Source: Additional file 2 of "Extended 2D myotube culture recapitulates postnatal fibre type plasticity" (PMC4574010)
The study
The authors isolate satellite cells (myoblasts) from the longissimus dorsi (LD) muscle of 4 to 6 week old pigs, grow them in 2D on a Maxgel/rat collagen coating, switch them to differentiation medium to form myotubes, and test how coating and medium affect the myotubes over several weeks, without nerve supply.

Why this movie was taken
It is one of five films of live myotubes at different days and in two differentiation media. This one is day 8 in DM2 (high-glucose DMEM with 2 % horse serum). In the general protocol, cells first differentiate in DM1 (with Ultroser G), and from day 5-7 a quarter of the medium is replaced with DM2 every third day. Single transmitted-light view; no fluorescent marker is described. The red clock runs from 00:14:15 to 00:15:06, probably h:min:s (about 51 s). Many frames are repeats. No scale bar is visible and magnification is not given.

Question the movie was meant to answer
What, if anything, do the myotubes do during the recording, which ones, and with what timing?

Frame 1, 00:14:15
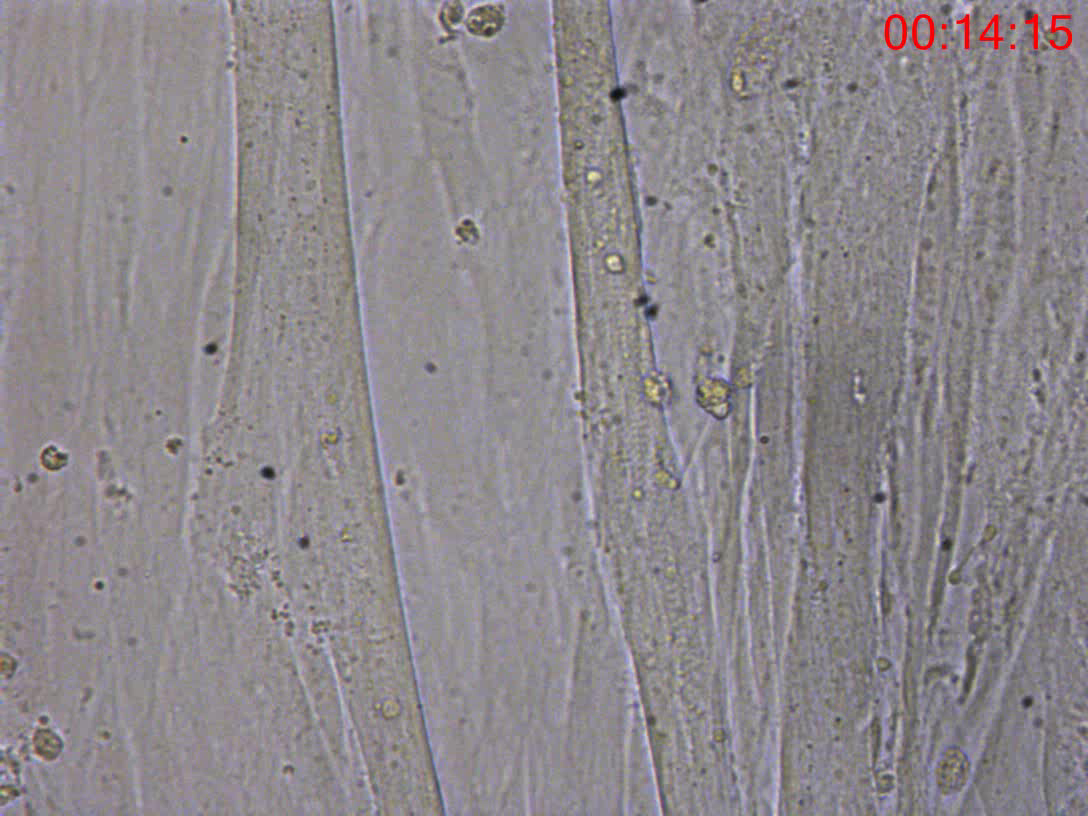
These are pig muscle fibres built in a dish: satellite cells from the longissimus dorsi have left the cell cycle, lined up and fused into long myotubes, which are normally multinucleate. Two broad myotubes run nearly parallel, and a denser sheet of narrower, overlapping tubes and spindle-shaped cells lies beside them. The thin, flat cells in between are probably unfused myoblasts or fibroblasts.

The middle myotube shows fine, regular cross-banding along part of its length, which suggests that its myofibrils have aligned their sarcomeres; the broader tube beside it looks mostly granular, with no clear banding. The middle tube also holds refractile droplets, perhaps lipid or vacuoles, and the rounded granular bodies on and between the tubes are probably dying cells or their remnants.

In mature muscle, a motor nerve triggers an action potential, the voltage sensor in the membrane opens ryanodine receptors, and the released calcium lets myosin pull on actin. Here there is no nerve, so any twitch would have to start in the myotubes themselves, as is known from other cultured muscle. The movie asks which tubes do this, and whether they act together or independently. One frame shows structure, not activity: the tubes are extended and smooth-edged, but whether they are relaxed cannot yet be judged.

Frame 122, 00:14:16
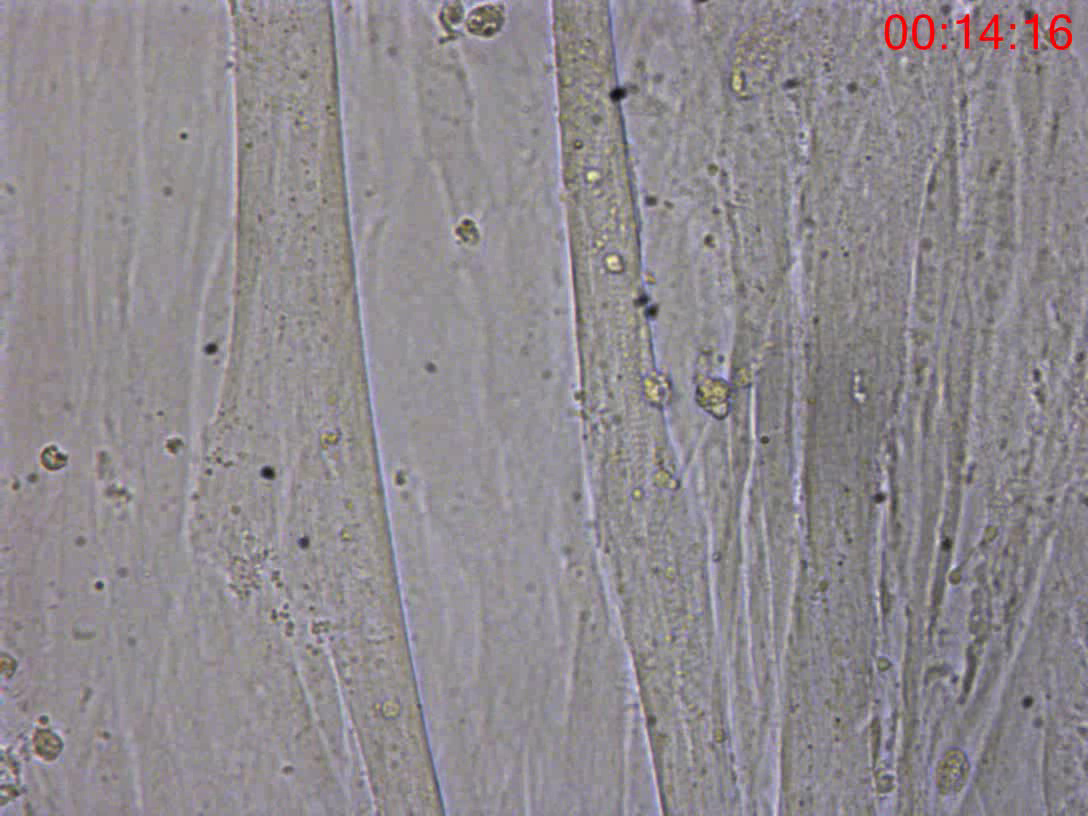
The cross-banded middle myotube twitches once within this first second, without a nerve, and is back at rest by the end. After roughly 0.4 seconds of stillness, the droplets in its upper part slip down the tube and toward the dense sheet by about a seventh of the tube's width, and they return within about a third of a second. The rounded body attached to its edge moves sideways with them. The loose body lying between the two broad tubes does not move, so neither the stage nor the medium is shifting.

A pull this brief fits an action potential that starts in the muscle itself: calcium released from the sarcoplasmic reticulum would lift troponin-tropomyosin off the actin sites, and calcium uptake would end it. Neither voltage nor calcium is visible here. In other cultures, mouse myotubes are known to contract without nerves (PMC6190753).

The broad granular tube shifts toward the middle tube at the same moment, by about a third as much as the droplets, and the nearest strands of the dense sheet slide slightly. One twitch cannot yet show whether these neighbours contract themselves or are pulled, nor whether the middle tube has a rhythm.

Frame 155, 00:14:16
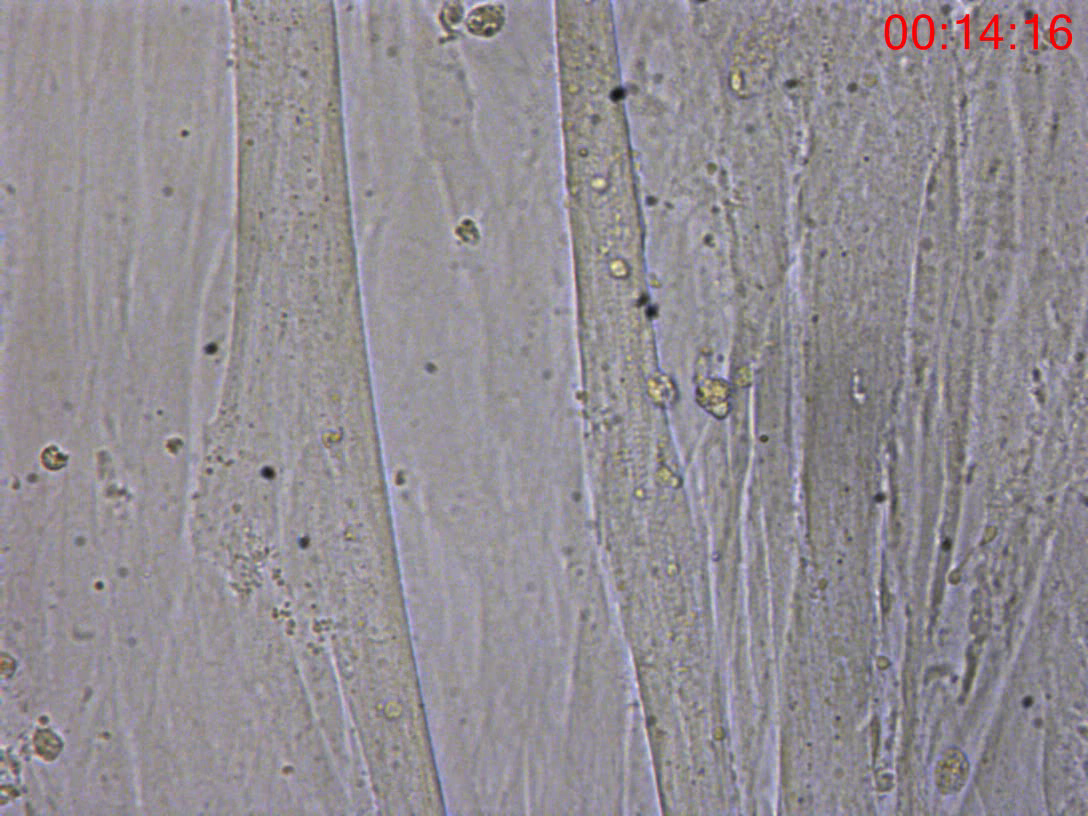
The cross-banded middle myotube contracts again, about one second after its first twitch. Droplets in its upper part are pulled down the tube, while those below the banded stretch move slightly the opposite way, so its contents converge by about 3%. The tube also shifts a little toward the dense sheet, carrying the attached edge body with it. Loose bodies nearby stay put, ruling out stage drift. The shortening appears within about 0.2 seconds and has not relaxed by the end.

Such speed fits calcium released from the sarcoplasmic reticulum exposing actin to myosin, probably after a spontaneous action potential, though neither is visible here. Convergence near the banded zone suggests that its sarcomeres pull the flanking segments inward.

The broad granular tube shifts sideways toward the middle tube, starting within about a tenth of a second of it. Its upper contents move up, opposite to the middle tube's droplets, so simple dragging by that tube is unlikely. It may be pulled by segments beyond the view, its own or a neighbour's. The nearest strands of the dense sheet also slide slightly up along their length.

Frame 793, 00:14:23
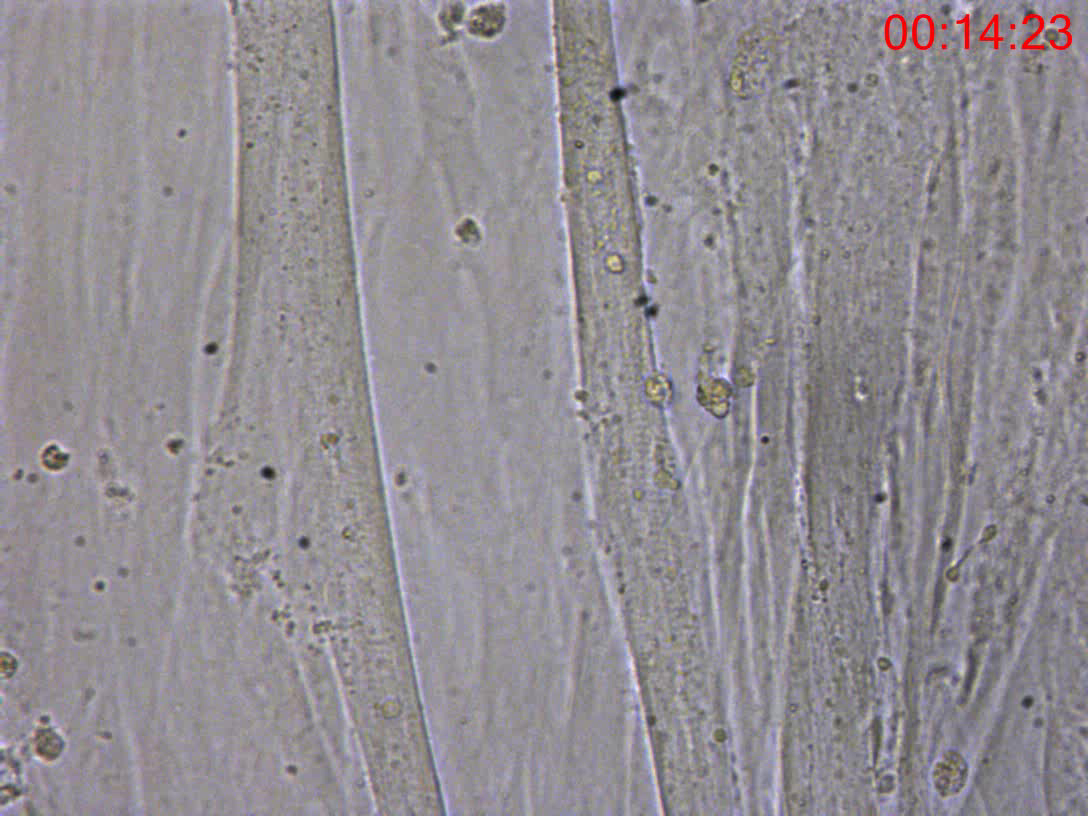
The cross-banded middle myotube relaxes and then keeps beating, with six more twitches between 00:14:17 and 00:14:22, each 0.8 to 1.1 seconds after the last. In each its upper droplets slip down the tube and toward the dense sheet by nearly the same distance, the edge body moves sideways with them, and all are back within about a third of a second. The tube is at rest at 00:14:23.

Relaxation this quick fits SERCA pumps returning calcium to the sarcoplasmic reticulum, so that troponin-tropomyosin again blocks myosin binding while the stretched matrix and the tube's own elasticity restore its length. More than half of each cycle is spent at rest, so calcium is probably cleared well before the next beat. The repeating size and spacing suggest all-or-none action potentials from a membrane that drifts back to threshold at a fairly steady rate, although voltage is not recorded.

The broad granular tube shifts toward the middle tube in every beat and back again, while the body between them stays put. The nearest strands of the dense sheet slide slightly in step too, so the three share a rhythm.

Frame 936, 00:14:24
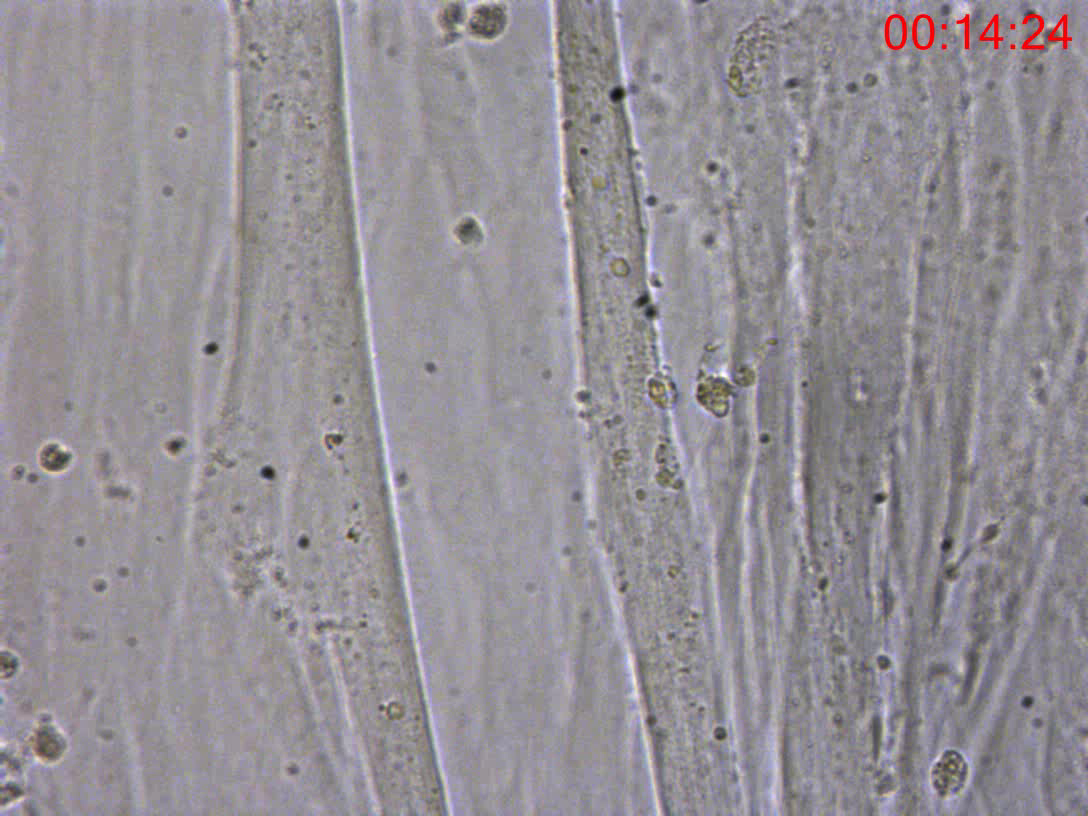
The cross-banded middle myotube keeps its beat of about one per second. Late in 00:14:23 its upper droplets slip down the tube and toward the dense sheet, and the attached edge body moves sideways. They return before 00:14:24, then make nearly the same shift about a second later in the current frame, where the tube is still displaced. The focus also changes between the two twitches, but loose bodies stay put, so the motion is real.

The similar size again suggests all-or-none events, probably action potentials each releasing a similar pulse of calcium, and the full return between them implies that calcium was cleared in well under a second.

The broad granular tube shifts toward the middle tube in step with it, while bodies lying between them do not move. That argues against dragging through the matrix: the tube, which bows away from the middle tube, may be contracting and straightening its curve, or the two may be joined beyond the view. The nearest strands of the dense sheet also slide slightly with the beat, without clear shortening of their own.

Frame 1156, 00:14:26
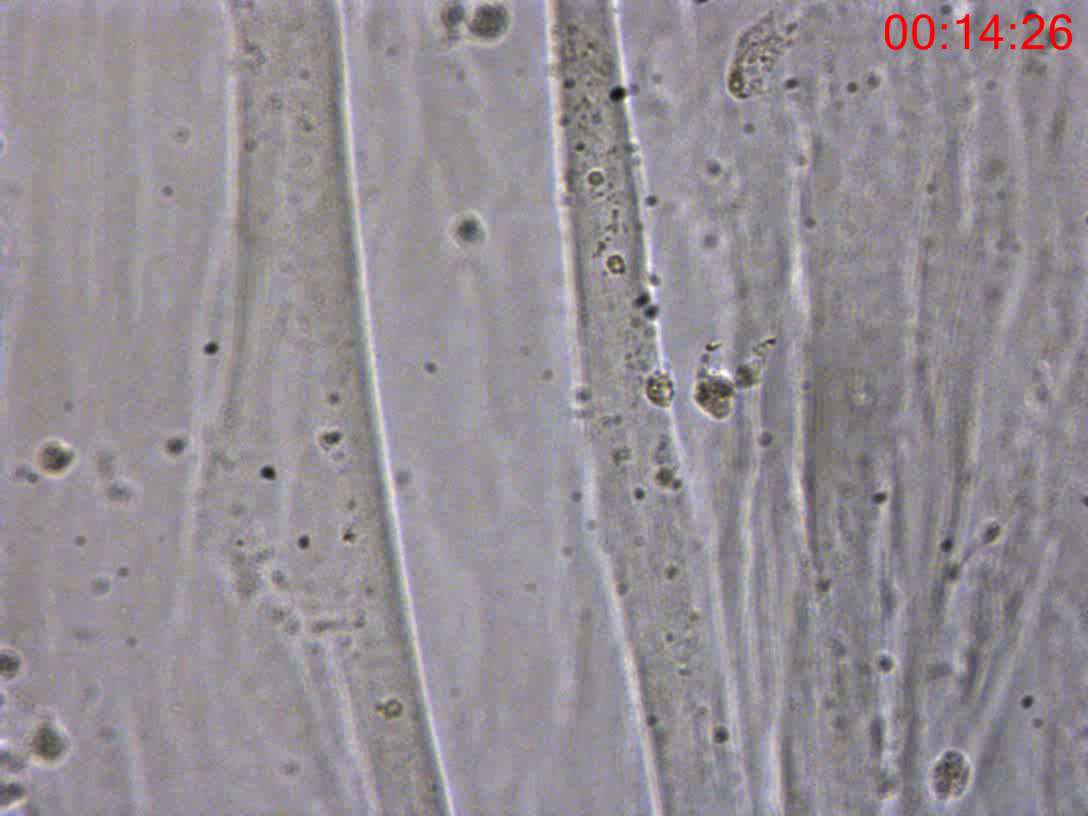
The cross-banded middle myotube continues its run of separate twitches. It relaxes from the one under way at 00:14:24, then contracts again late in 00:14:25 and once more within 00:14:26, and is relaxed at the end. Each time its upper droplets dip down the tube by a similar distance and the edge body moves with them, while loose bodies stay put. Banding looks fainter because the focus moved, not because sarcomeres were lost.

Twitches come about every 0.9 to 1 second, continuing the earlier rhythm. The tube probably has an unstable membrane potential that reaches threshold repeatedly. In rodents, muscle chloride conductance is very low at birth and rises later under nerve control (PMC4410605), so a muscle cell that has never had a nerve may lack this brake. Full return between twitches implies that calcium clearance keeps up, so they do not fuse into tetanus.

The broad tube again shifts in step, supporting coupling but not showing whether it contracts itself. The strands of the dense sheet nearest the middle tube slide slightly with each beat.

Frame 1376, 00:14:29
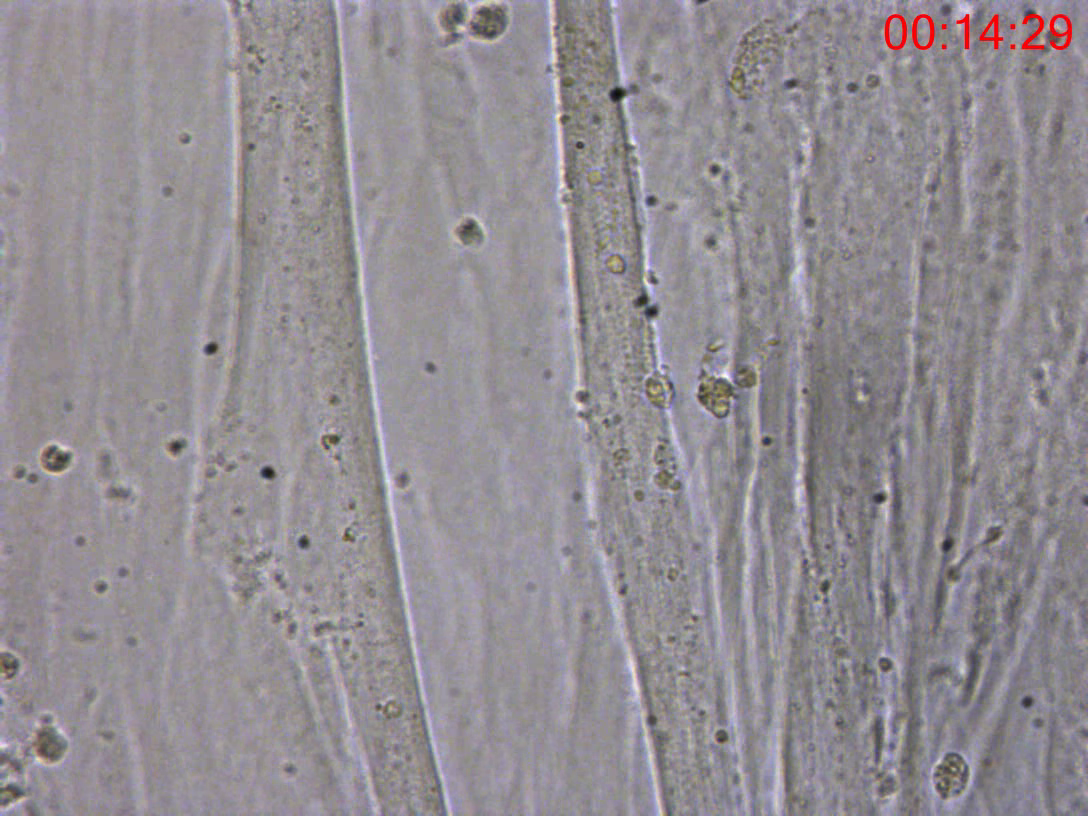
The cross-banded middle myotube keeps firing, with two more separate twitches 0.8 to 0.9 seconds apart: one within 00:14:27 and one around 00:14:28. Each time its upper droplets slip down the tube and toward the dense sheet, the edge body moves with them, and all return before the next beat. The two shifts are about equal in size, as expected if each action potential releases a similar pulse of calcium. The tube is relaxed at 00:14:29.

The beating looks fairly regular, which fits a membrane that repolarises and drifts back to threshold at a steady rate, though this is a guess without a voltage recording. Cross-banding is visible again beside the edge body as focus shifts, confirming that the sarcomeres persisted through repeated contractions.

The broad tube moves toward the middle tube with both beats, by about as much as the edge body does, still without clear shortening of its own. The nearest strands of the dense sheet slide slightly up along their length in the same beats, so the activity is shared across neighbouring tubes rather than confined to one, whatever couples them.

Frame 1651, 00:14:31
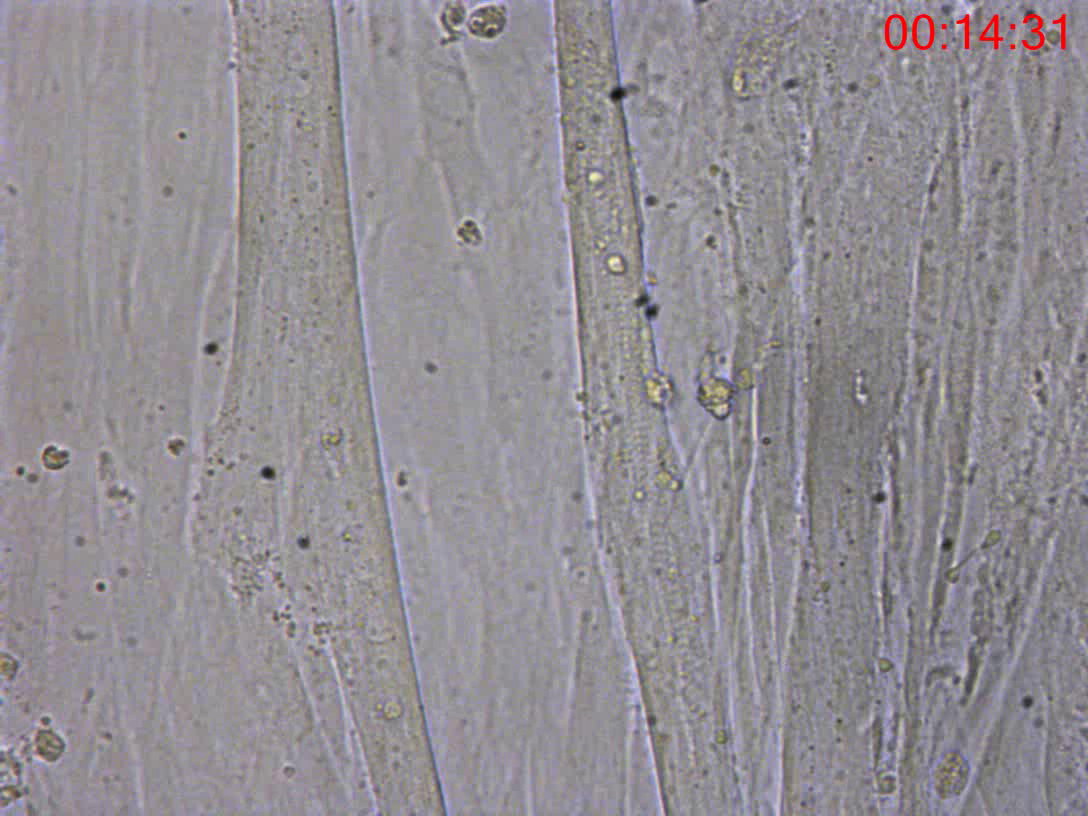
The cross-banded middle myotube keeps beating, with three more twitches: one within 00:14:29, one within 00:14:30 and one around 00:14:31. Each time its droplets slip down the tube and toward the dense sheet by nearly the same distance, then return before the next beat, and the tube is relaxed at the end while nearby loose bodies hold still.

The gaps are about 1.0 and 0.8 seconds, so the rhythm varies slightly from beat to beat, as expected from a membrane reaching threshold on its own rather than being driven by a fixed clock. Calcium clearance probably still outpaces firing, since the twitches remain unfused, and there is no sign of fatigue.

Better focus shows cross-banding over a longer stretch, above and below the edge body, so the aligned sarcomeres lie where the contents converge. The broad tube again shifts toward the middle tube with each of the three beats, and the nearest strands of the dense sheet slide slightly with them, which keeps coupling the likelier reading than chance.

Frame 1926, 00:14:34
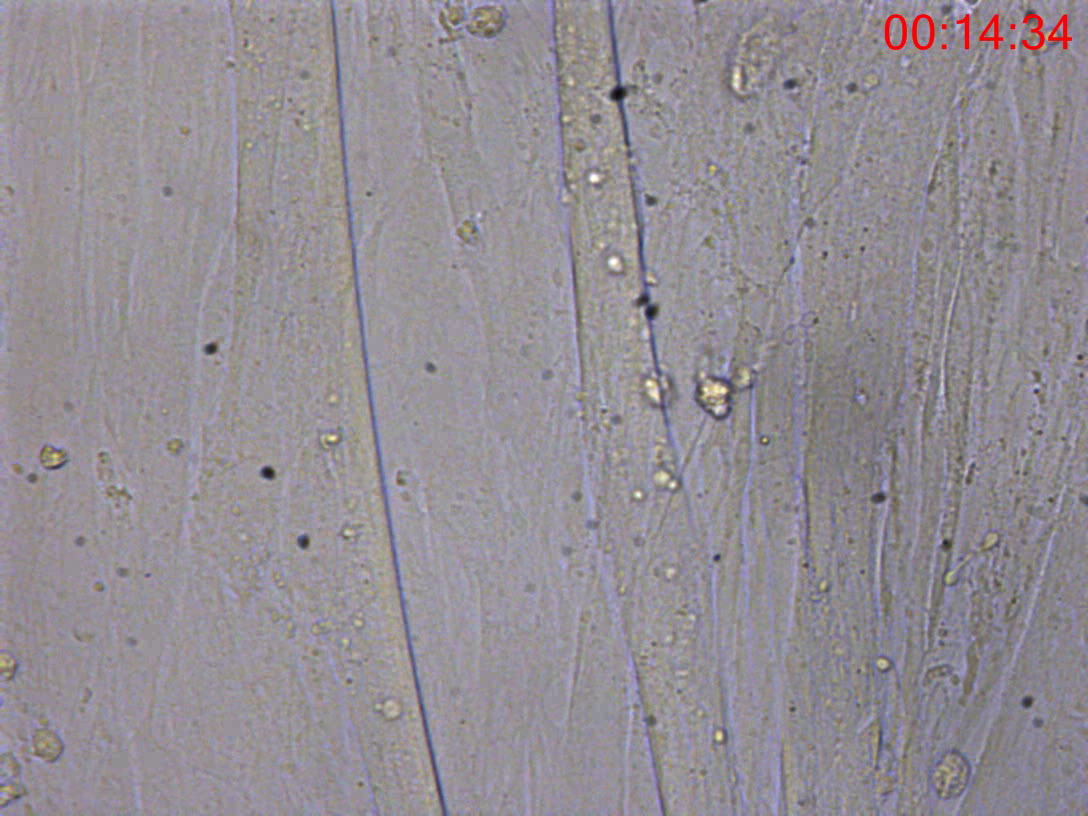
The cross-banded middle myotube adds three more twitches about a second apart, early in 00:14:32, early in 00:14:33 and early in 00:14:34. Each time its upper droplets slip down the tube and toward the dense sheet by nearly the same amount, the edge body shifts with them, and everything is back or nearly back within about a third of a second, while loose bodies hold still. The matching size again suggests all-or-none action potentials followed by quick calcium clearance, with no sign of fatigue.

The gap of about 0.8 seconds seen before has lengthened again to about one, so the rhythm wanders around one beat per second rather than speeding up.

The broad tube shifts toward the middle tube in each beat and back, supporting coupling without proving its own contraction, and the nearest strands of the dense sheet slide slightly in step. The faded banding and lost granules at 00:14:34 come from refocusing, not from changed myofibrils.

